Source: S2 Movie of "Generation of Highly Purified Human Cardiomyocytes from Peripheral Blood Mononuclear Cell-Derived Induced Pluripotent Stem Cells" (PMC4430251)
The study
The authors reprogram T cells from the blood of a human donor into induced pluripotent stem (iPS) cells with retroviral OCT3/4, SOX2, KLF4 and c-MYC. They then apply a directed cardiac differentiation protocol to the iPS cells as floating aggregates, and compare ways of enriching for cardiomyocytes, including a glucose-free lactate medium (metabolic selection).

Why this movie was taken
It documents the aggregates in suspension culture on day 26 after the start of differentiation, without metabolic selection. The aggregates were given bFGF, activin A and BMP-4 from day 3 to day 7, kept at 5% oxygen until day 14 and at 20% oxygen afterwards. Single panel, greyscale, apparently transmitted light; no fluorescent marker is mentioned, so grey level does not report a particular molecule or cell type. Many separate aggregates fill the field. 317 frames; the frame interval and total duration are not stated and no clock is printed. Scale bar (lower right) 200 µm.

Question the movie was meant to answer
What, if anything, do the aggregates do over the recording at this stage, and does this differ from one aggregate to another?

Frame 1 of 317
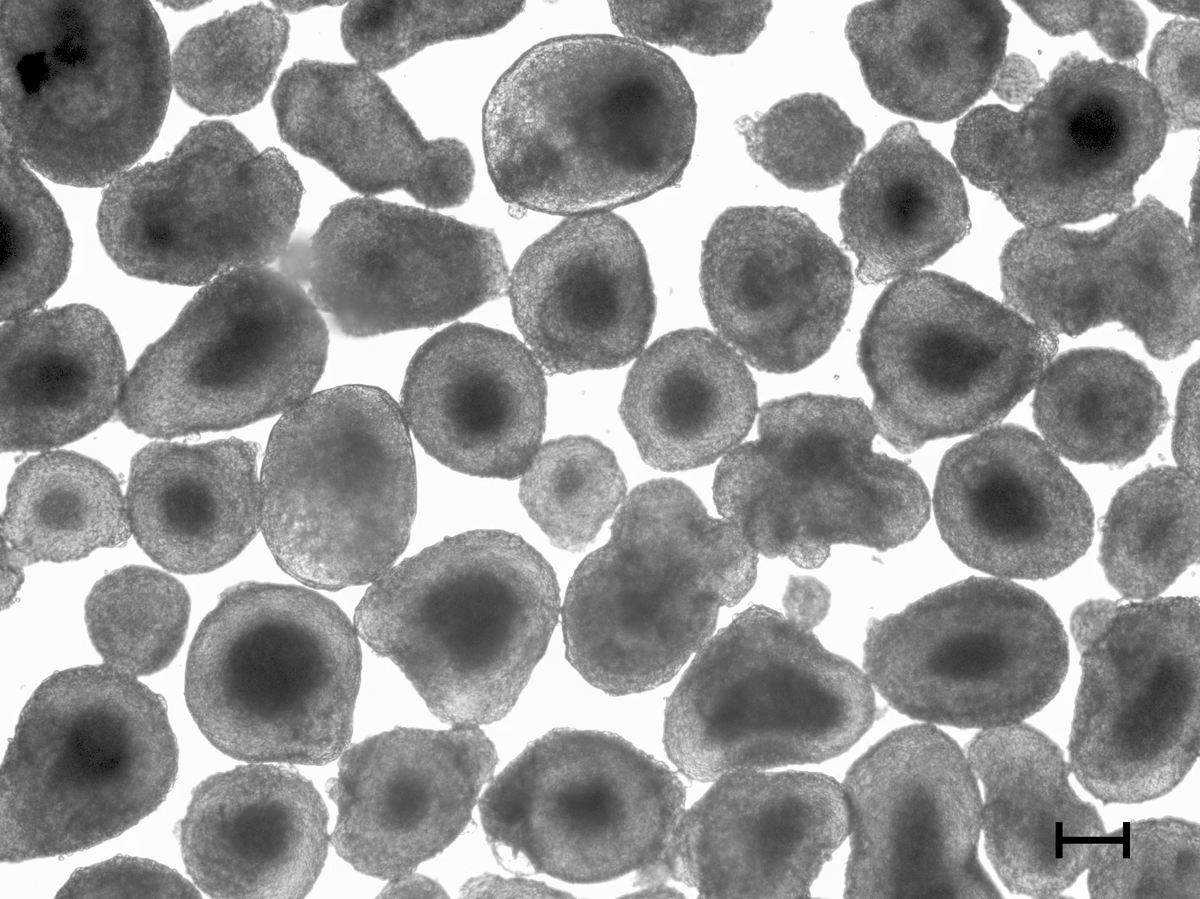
Each aggregate is a small, vessel-free tissue grown from iPS cells that began as human T cells. In directed cardiac protocols generally, activin A and BMP-4 with bFGF steer cells through mesoderm toward cardiac fates. Because no lactate selection was applied here, cardiomyocytes probably share these aggregates with fibroblast-like, endothelial or endodermal cells. Cardiomyocytes that have built sarcomeres can fire spontaneously: an action potential admits calcium, myofilaments shorten, and gap junctions carry the excitation to neighbours, so an electrically coupled aggregate can twitch as one. The recording asks which aggregates do this, and whether they share a rhythm.

At this moment the population is already heterogeneous. Most aggregates are compact, roughly 300 to 600 µm across, and many have a dense core inside a paler rim about 100 µm thick. The core is partly a longer light path, but it may also hold tightly packed tissue or dying cells, since oxygen typically penetrates only 100 to 200 µm. A few aggregates are translucent with a thin, smooth wall, suggesting fluid-filled cysts, while lobed ones look like fused neighbours. Many aggregates touch, so one that contracts could passively push another. A single frame cannot show beating, and morphology alone does not identify cardiomyocytes.

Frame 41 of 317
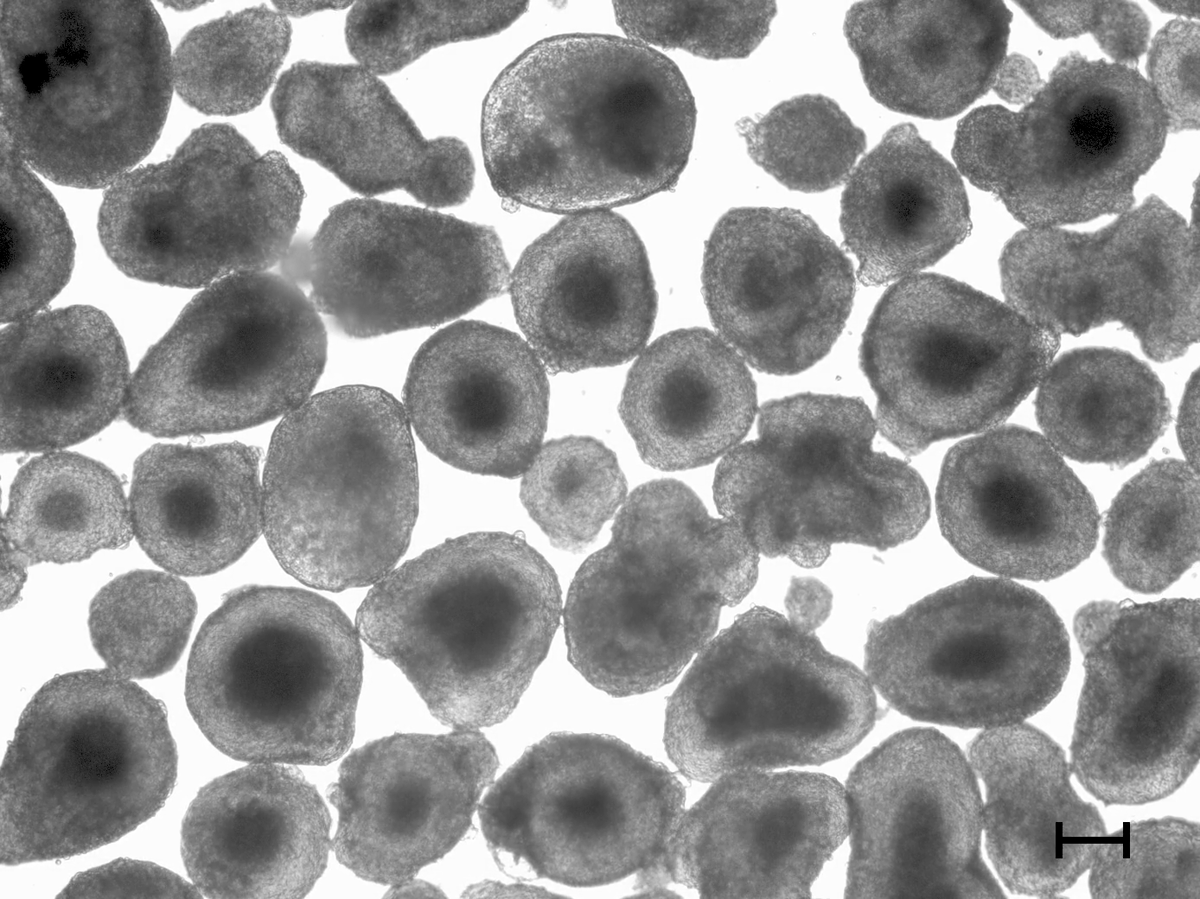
Many aggregates are beating, each on its own schedule. At least two dozen of roughly 45 contract and relax once or more in this interval, typically reaching peak shortening in 3 to 5 frames and recovering over 4 to 8. Coupled cardiomyocytes shortening together would give this fast rise and slower elastic return; growth or drift would not.

The elongated aggregate above the translucent cyst contracts twice: its interior slides about 50 µm toward its tapered tip, the end rounds up, then everything returns. The cored aggregate at the upper right and the pear-shaped one at the lower left also beat twice, their cores moving about 20 to 25 µm. The broad-cored aggregate below the centre and the right-hand lobed aggregate near the centre each beat once. The cored aggregate at the lower border is caught contracted now, whereas the teardrop is relaxed between beats.

Not every movement is contraction. The larger cyst near the top keeps its form but is pushed about 10 µm when the cored aggregate touching its underside beats. The translucent cyst and its neighbours slide slowly without recoil, probably still settling.

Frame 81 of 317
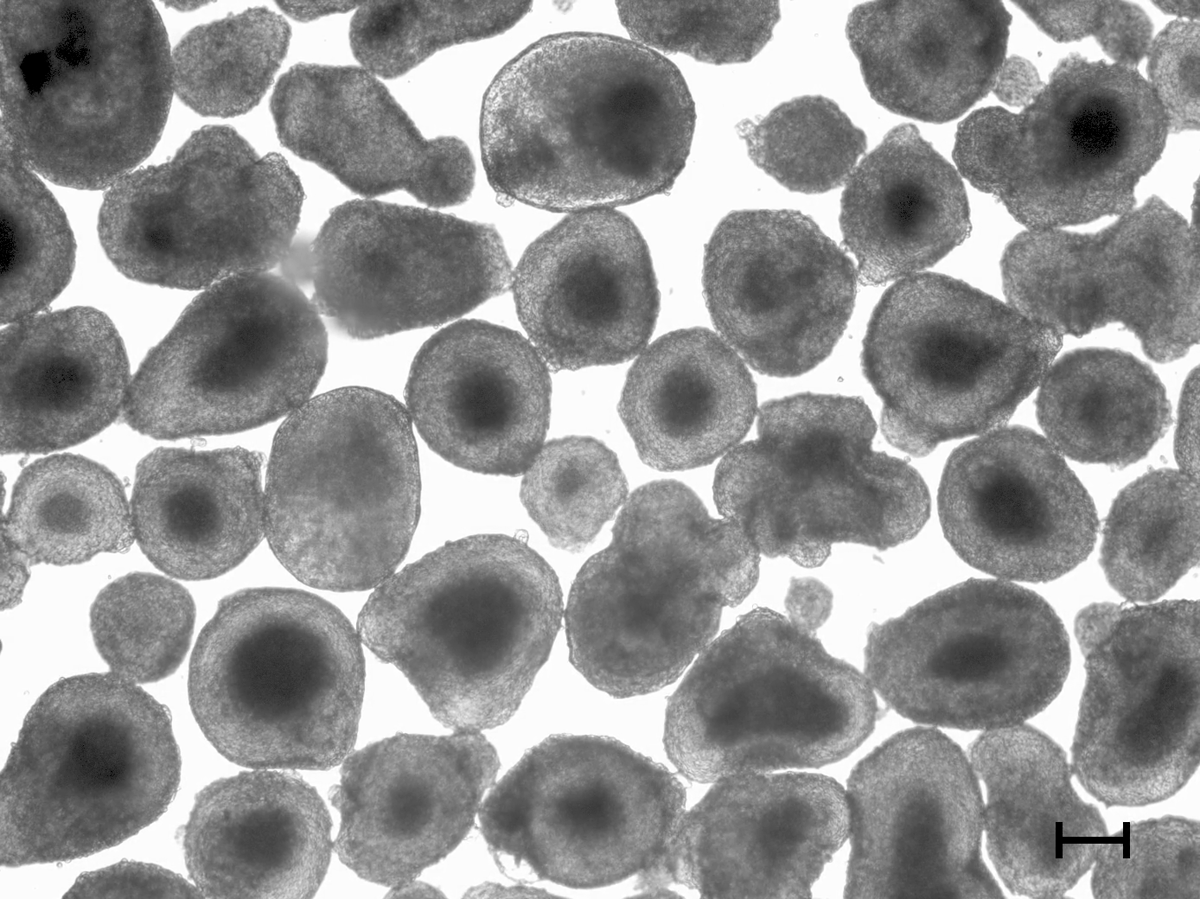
Most active aggregates complete further contractions and relaxations, but their pacing differs widely. The upper-right cored aggregate, the pear-shaped one at the lower left and the teardrop each beat twice, about 17 to 24 frames after their previous beats; the elongated aggregate above the cyst beats once. Regular spacing within one aggregate and different spacing between aggregates fit a separate pacemaker in each piece of tissue, with no shared trigger.

The aggregate at the right border, contracted and drawn about 20 µm toward the round one above it when the interval opens, relaxes away, beats once more around frame 71 and relaxes again. Its sliding is therefore a beat cycle rather than drift.

Others fall silent: the broad-cored aggregate, the right-hand lobed one near the centre and the conical one beside the cyst do not beat, and the aggregate beneath the broad-cored one, which beat twice earlier, has paused. Silence here does not mean absence of cardiomyocytes. The larger cyst near the top is kicked again as its neighbour beats and does not fully return, while the translucent cyst's group keeps creeping by about 10 µm.

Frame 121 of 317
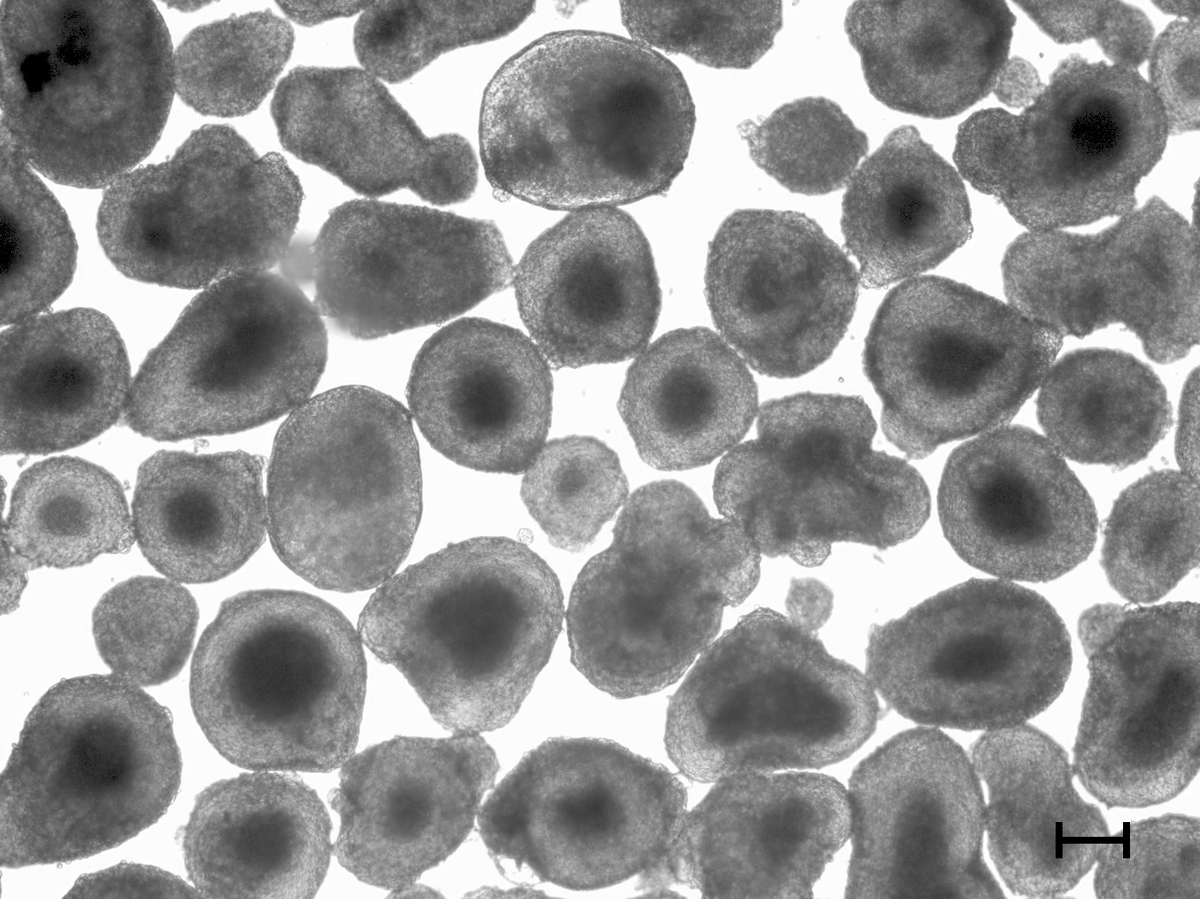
Beating continues across much of the population, and several rhythms become clear. The cored aggregate at the lower border makes its second full contraction around frame 95, some 55 frames after its first: its core slides about 25 µm, the near margin draws to a peak against the large cored aggregate above it, and both return. Coupled cardiomyocytes shortening and relaxing best explain an identical repeat. The upper-right cored aggregate beats twice, about 21 frames apart, and the elongated one above the cyst once.

The pear-shaped aggregate at the lower left and the large cored one beside it contract within a frame or two of the lower-border aggregate. Their earlier beats did not all match, so this coincidence does not establish coupling. The pear-shaped aggregate then goes quiet. The conical aggregate beside the translucent cyst also beats once, about 88 frames after its previous contraction, so some tissues fire rarely.

The translucent cyst shows no beat. Its mottled lower texture changes and fades while its outline barely alters, which suggests slow rolling. The right-hand lobed aggregate and the broad-cored one remain silent between widely spaced beats.

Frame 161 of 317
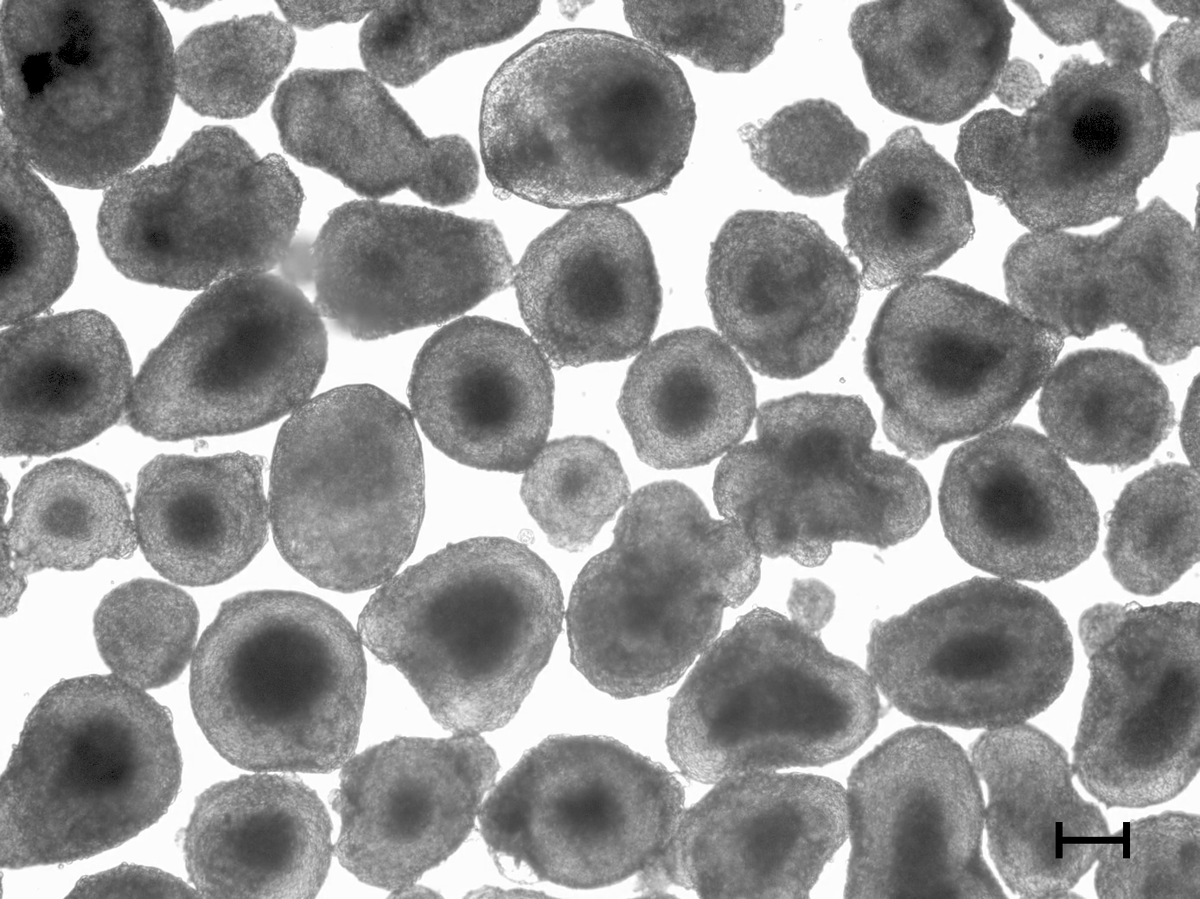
The right-border aggregate is caught mid-contraction: it is drawn about 20 µm toward the round one above it, as in its earlier beats, and it also beat around frame 132. Repeats of the same movement every 28 to 34 frames fit its own cardiomyocytes better than jostling in the medium.

Starting and stopping is now evident. The aggregate beneath the broad-cored one resumes around frame 149 after more than 100 silent frames and contracts again by the end of the interval. The pear-shaped aggregate at the lower left stays silent throughout. A pause followed by recovery suggests that its cells remain alive and excitable while pacemaking, or conduction from a pacemaker region, fails for a time; the movie does not report which.

Other rhythms persist. The upper-right cored aggregate beats twice about 21 frames apart, and the elongated one above the cyst beats around frame 126, its intervals having stretched from about 20 to 40 frames. The larger cyst near the top is pushed again by the cored aggregate beneath it, showing how one beating tissue moves a passive neighbour. The right-hand lobed aggregate near the centre stays silent.

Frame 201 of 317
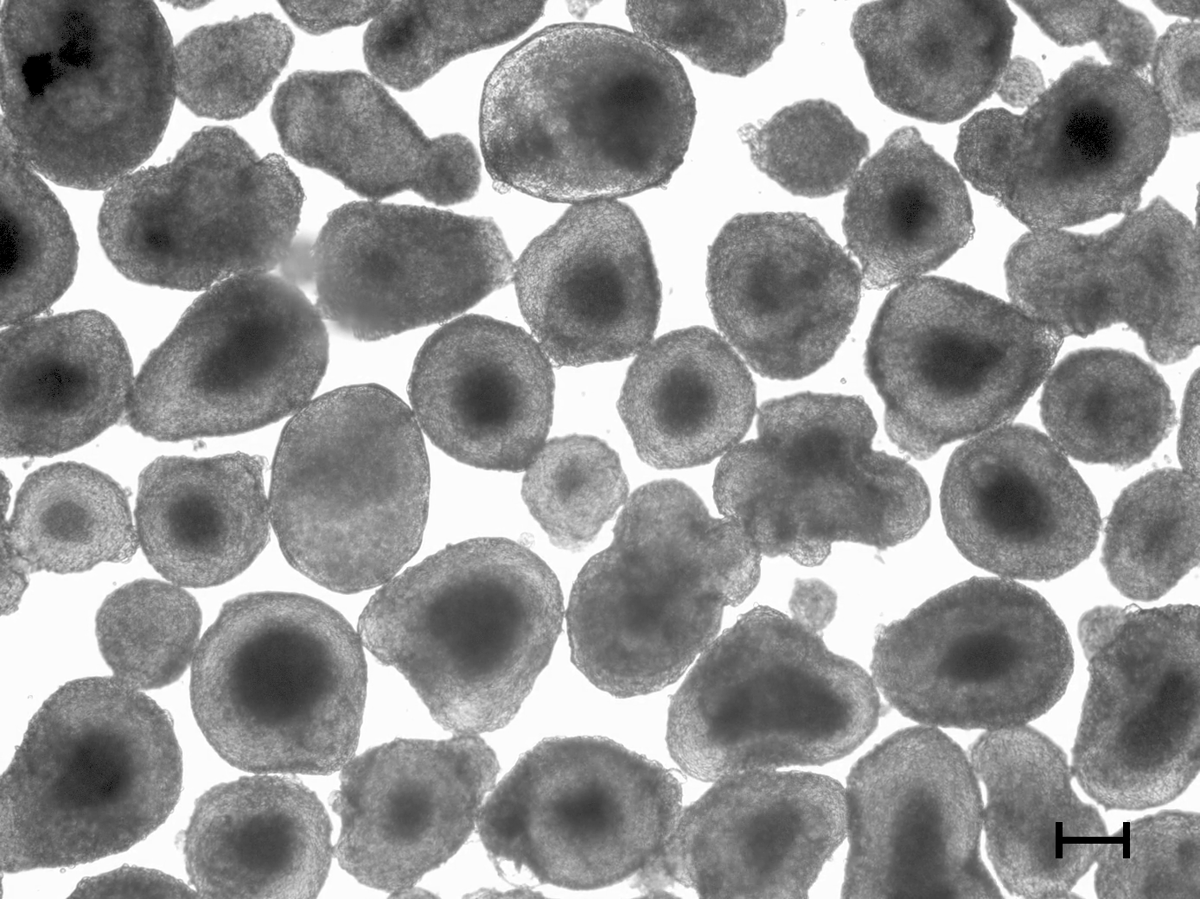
The pear-shaped aggregate at the lower left resumes beating after a silence of nearly 80 frames. Its dense core shifts about 23 to 25 µm into the aggregate, returns, then shifts again by now while the outer contour moves much less, the same deformation as in its earlier beats. Cardiomyocytes near the core probably pull it through softer surrounding tissue.

The upper-right cored aggregate also beats twice and is contracted now. The two look nearly simultaneous here, but they do not touch and differed earlier, when one paused while the other kept beating. The match is therefore probably chance.

Some rhythms are slowing. The upper-right aggregate's interval has lengthened from about 21 to 29 frames, and the teardrop beats once after a gap of more than 50 frames, where 22 had been usual. The aggregate beneath the broad-cored one meanwhile keeps a steady rhythm of about 20 frames, so the slowing is not imposed equally on all.

The translucent cyst slides sideways by about 15 µm and widens only slightly, without recoil, so rolling or displacement explains it better than a beat. The right-hand lobed aggregate near the centre remains silent.

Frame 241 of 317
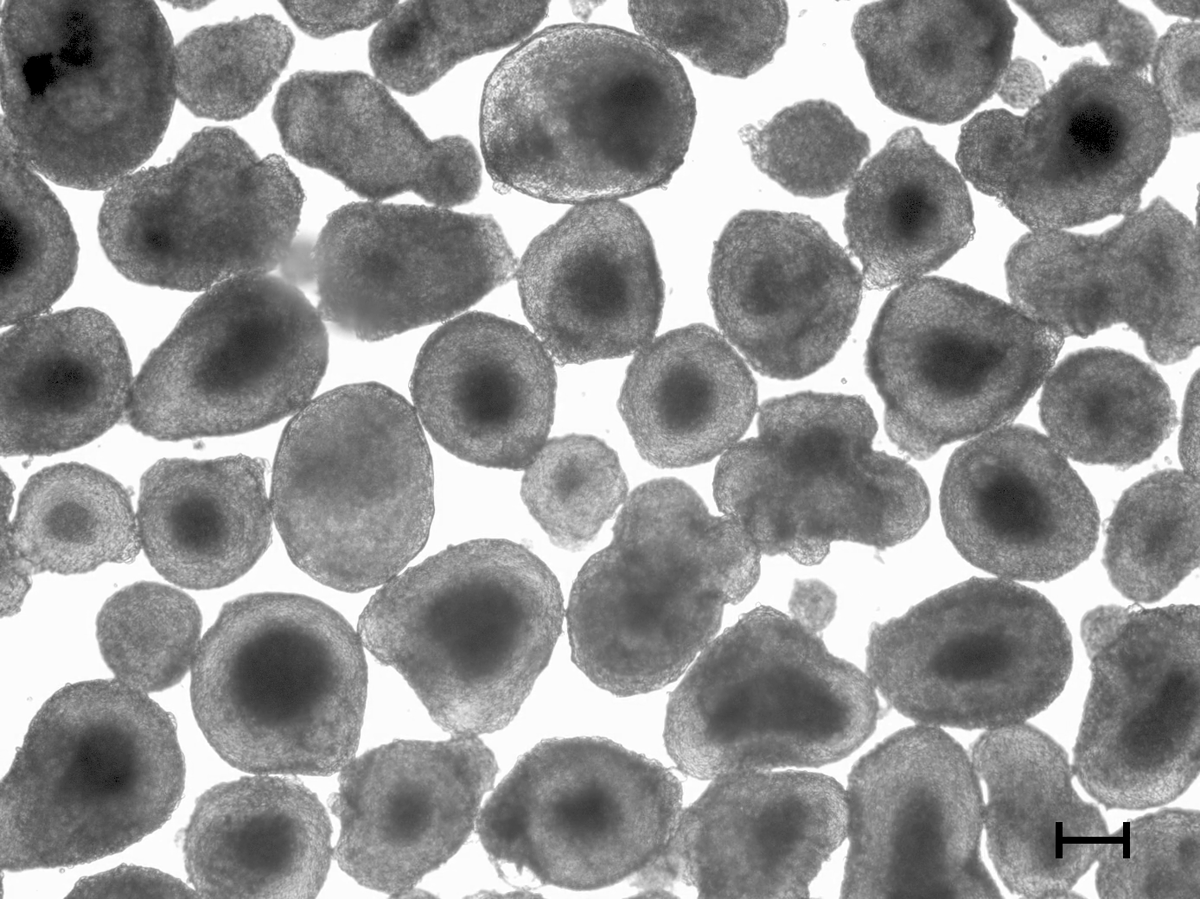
The pear-shaped aggregate at the lower left relaxes, beats once more around frame 232 and recovers, its core travelling about 25 µm as before. The upper-right cored aggregate also relaxes and then beats again around frame 238, so it is still relaxing at the current frame. Their near match has opened to about six frames, as expected of two unconnected pacemakers running at different intervals, now about 33 and 37 frames.

Slowing spreads. The aggregate with opaque deposits at the upper-left corner beats around frame 209, after an interval that has stretched from about 22 frames to 41, and does not beat again by now. The elongated aggregate above the cyst is down to one beat in about 50 frames. Yet the aggregate beneath the broad-cored one holds near 23, and the cored one under the larger cyst holds near 35.

The translucent cyst makes a sideways step of about 5 to 10 µm around frames 212 to 218, as the conical aggregate touching it contracts, and stays there. Contact with a beating neighbour may have pulled or rolled it. The cyst's outline shows no beat, and the right-hand lobed aggregate stays silent.

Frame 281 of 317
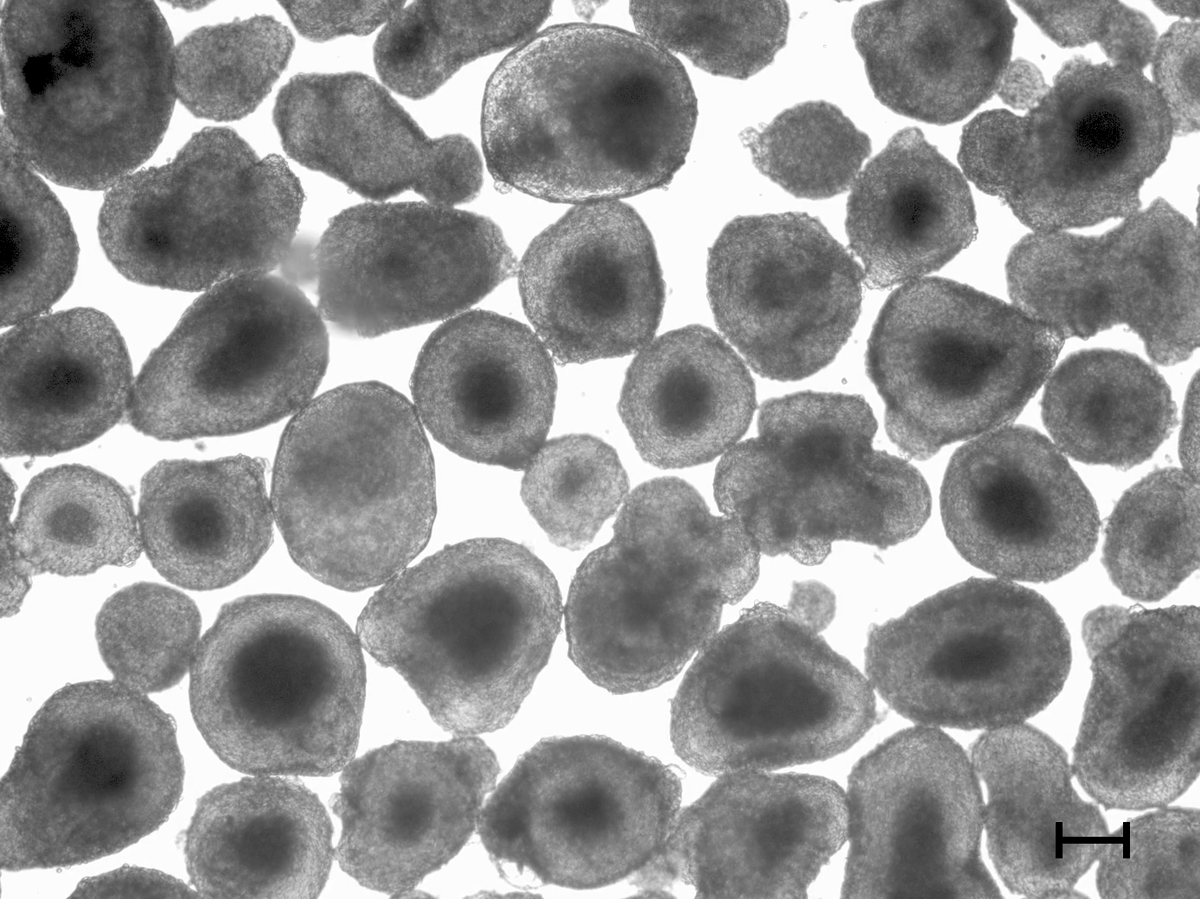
The broad-cored aggregate below the centre is caught in contraction, its first since about frame 16. Its wide, bean-shaped core draws into a compact mass, one end pulling in by about 35 µm, while the outline shortens only about 3%. The indented lower margin fills out and the shoulder bulges toward the tiny aggregate above it. Exact repetition of its earlier beat after some 260 silent frames makes a roll unlikely. Coupled cardiomyocytes shortening around a soft core, with tissue displaced into the free margins, fit better.

The right-hand lobed aggregate near the centre also reawakens, around frame 269: its dense middle slides about 20 µm and returns. It too had been silent since the opening frames. What restarts such tissue is not visible; mechanical stimulation by beating neighbours or a recovering pacemaker are guesses.

The pear-shaped aggregate at the lower left beats around frame 264, and the elongated one above the cyst is just starting to contract. The upper-right cored aggregate does not beat in this interval, and the deposit-bearing one at the upper-left corner is silent. Activity therefore falls in some tissues while it returns in others.

